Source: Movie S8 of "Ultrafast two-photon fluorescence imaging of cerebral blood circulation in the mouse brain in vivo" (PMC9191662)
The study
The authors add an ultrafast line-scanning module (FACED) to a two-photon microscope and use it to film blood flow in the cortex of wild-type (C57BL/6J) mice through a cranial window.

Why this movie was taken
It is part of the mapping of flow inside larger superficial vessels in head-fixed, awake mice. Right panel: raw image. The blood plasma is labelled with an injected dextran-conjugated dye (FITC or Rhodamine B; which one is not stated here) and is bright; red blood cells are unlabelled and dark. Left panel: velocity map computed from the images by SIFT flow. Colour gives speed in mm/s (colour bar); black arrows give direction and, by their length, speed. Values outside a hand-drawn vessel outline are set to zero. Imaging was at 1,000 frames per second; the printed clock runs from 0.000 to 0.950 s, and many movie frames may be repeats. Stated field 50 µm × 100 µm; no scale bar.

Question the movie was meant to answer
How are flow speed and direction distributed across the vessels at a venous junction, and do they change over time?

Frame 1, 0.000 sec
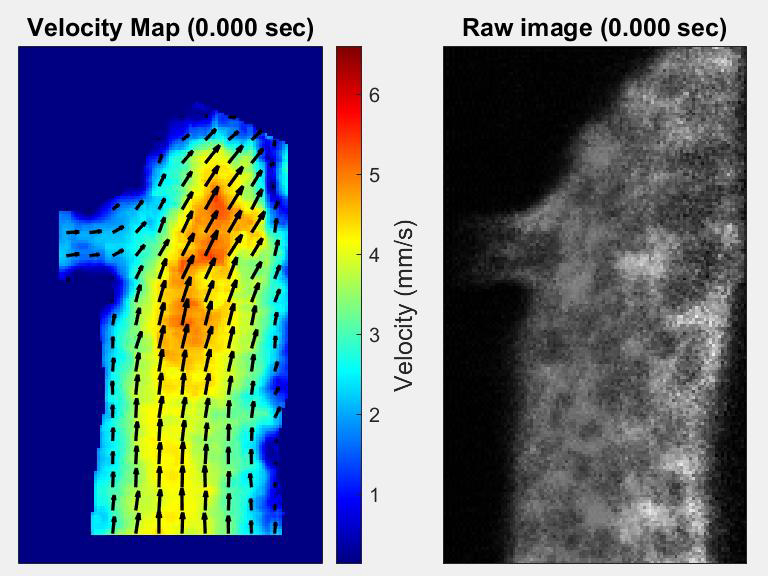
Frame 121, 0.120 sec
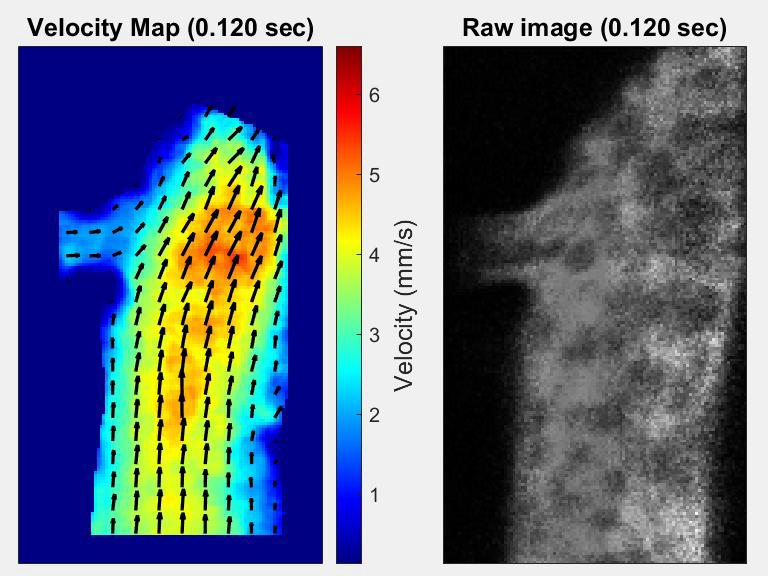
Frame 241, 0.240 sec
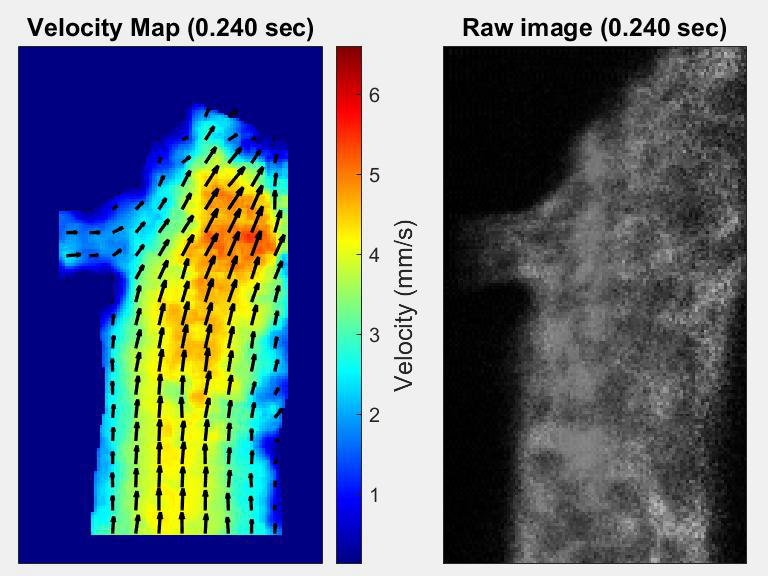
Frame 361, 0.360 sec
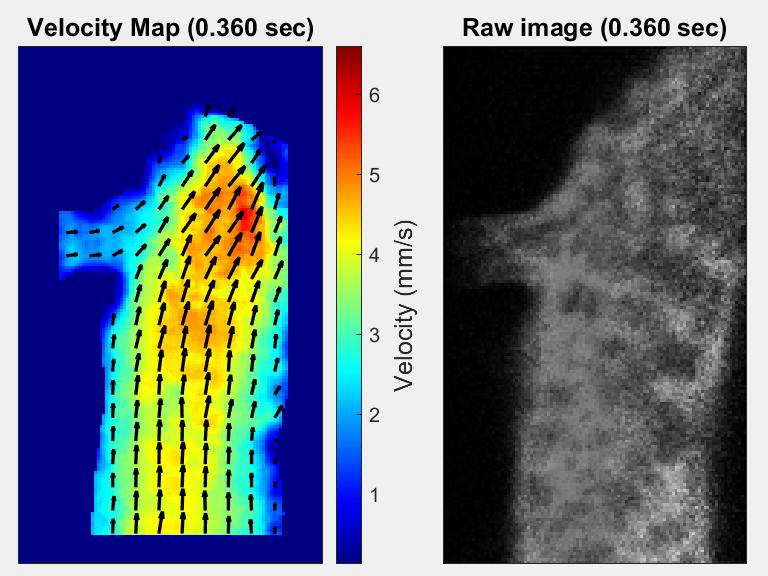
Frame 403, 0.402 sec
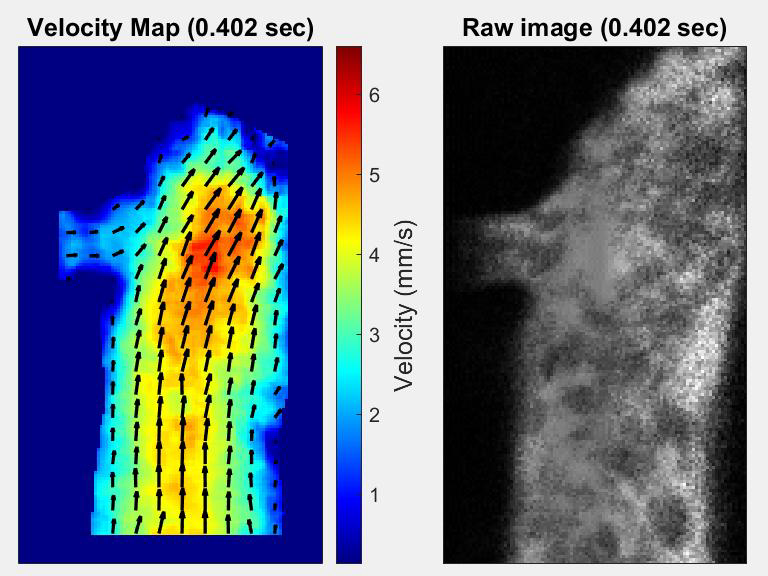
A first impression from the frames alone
A cortical vein and its 12 µm tributary carry a clear pulse of about 10 per second. Seen in frames: red cells followed in the raw images speed up and slow down nine times, with crests about 0.1 s apart and a trough-to-crest swing of about 9-10%. Troughs near 0.035, 0.135, 0.235, 0.335, 0.435, 0.635, 0.74, 0.84 and 0.937 s fit one steady period. Established: awake C57BL/6 hearts beat at about this rate, and arterial pulsation is usually thought to be strongly damped by the capillary bed. Inference: some of the heartbeat pulse is still present on the venous side, even in a small tributary. Brain motion along the trunk is a poor explanation: producing the axial swing of about 0.4 mm/s at 10 Hz would need about 6 µm of back-and-forth displacement, but the walls move by only about 0.1 µm. The question asked whether flow changes over time. The coloured map does not show this rhythm cleanly, so it is easily missed.

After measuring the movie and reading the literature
Heartbeat rhythm in a small brain vein
Red blood cells in a mouse brain-surface vein and its small side branch speed up and slow down by about a tenth, roughly ten times a second, most likely with the heartbeat, as the authors already reported for awake veins in general.

Missing first: no ECG goes with this movie, so that the heart drives the rhythm is inferred, and how the pulse reaches the vein is untested.

Blood leaving the cortex should have lost most of the arterial pulse. Here some remains. I tracked the dark red cells in the raw panel, ignoring the coloured map. Five of five regions in trunk, core, outflow and tributary peak at 9.8-9.9 Hz, with swings of 8.5-9.3% in trunk and core and 11% in the tributary, and each beats a matched noise null (p=0.002). Ten troughs about 100 ms apart include the first reader's nine. Brief tracking failures in the trunk near 735-770 ms were replaced by a running median, and the outflow amplitude is unreliable.

Motion does not explain it. Walls move 0.05-0.18 um at this rate, or about 6 um/s at most, against a speed swing near 0.4 mm/s. Up-and-down motion would narrow the tributary, yet its two edges move together. A frame-clock wobble was not directly tested, but the rhythm differs between recordings: arteriole S7 at 9.25 Hz with a 60% swing, venous S9 at 11.6 Hz and S11 at 8.6 Hz, all p=0.002. Venous S10 goes against a general claim: neither branch has a significant pulse (p=0.13, 0.20). So three of four venous junctions, this one included, pulse detectably.

The source paper already reports this. Its text ties venule flow to the cardiac cycle and says pulsatility is suppressed in awake mice. Fig. 2 shows an awake venule with a fundamental near 10 Hz and pulsatility indices of about 0.08-0.22; mine is about 0.12. Fig. 5E plots this very junction, described as more subdued. Human 7T work also finds 116 of 146 cortical veins pulsatile and favours passive pressure transmission.

Two small points go beyond the paper. My decoding of the SIFT map nearly loses the tributary rhythm (R2 0.01), while raw tracking shows it best (R2 0.76). This concerns the analysis, not the animal, and is partly limited by decoding colours. Second, the tributary may lead the trunk by about 6 ms (3-9 ms pooled). Only one of six trunk regions alone excludes zero, three of nineteen trough or peak pairs reverse the order, and S9's branches show no lag. I would not claim it without the deposited 1 kHz data. Overall: real, ordinary and already reported.

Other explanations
In-plane brain motion: below 1%. Edge motion gives about 6 um/s, some 60 times too little.
Up-and-down motion changing the depth at which the flow profile is cut: about 1%. For a parabolic profile a 10% swing needs a shift of about 0.3 radius from mid-plane, which would narrow the tributary by about 0.6 um and the trunk by over 1 um. The tributary edges move together, so its width changes by only about 0.02 um; trunk width by 0.08 um (amplitudes and phases in a check, arithmetic mine). Brightness has no 9.8 Hz peak.
Galvo amplitude wobble: below 1%; a 9% wobble would shift walls by micrometres.
Frame-clock wobble: about 2%, not directly tested. Different frequencies and sizes between movies, and no pulse in S10, speak against it.
Noise or clumps of cells: below 1%; p=0.002 in 5 of 5 regions.
SIFT or rendering artefact: excluded as the source; the raw images show the rhythm more clearly than the map.
Venous vasomotion: below 1% (established knowledge: far slower).

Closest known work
Nearest: PMC9191662 (source, opened). Same phenomenon, rate and size in awake mouse venules. It uses line scans of larger venules for spectra and gives no frequency for this junction.
PMC7214844 (opened at passages): 7T MRI, 116 of 146 human cortical veins pulsatile, small ones included; passive response to intracranial pressure favoured over passage through capillaries. Differs in species and scale.
PMC12576844 (opened at passages): human arterial-to-venous pulse delay, with venous sinuses compressed through fluid and tissue.
PMC10156610 (opened at passages): 10 kHz two-photon; heartbeat appears only as a source of motion in the passages found.
PMC7693336 (searched inside): no match for heart or pulsatility.
PMC6414623 (abstract only): retinal venous pulsation.
Left as new: only numbers for this junction, and that raw tracking recovers a tributary rhythm the published map nearly loses.

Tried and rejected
S10 as a repeat: rejected, p=0.13 and 0.20. A branch lag in S9: none. Trunk diameter pulsation: 0.08 um at 9.8 Hz, not the main variation (best fit at the 2 Hz lower limit), too small to claim. Brightness pulsation: 0.4%, no 9.8 Hz peak. The coloured map for the tributary: correlates only 0.32 with raw tracking; part of this may be my colour decoding of a narrow blue range. The commentary PMC9282448 could not be opened.

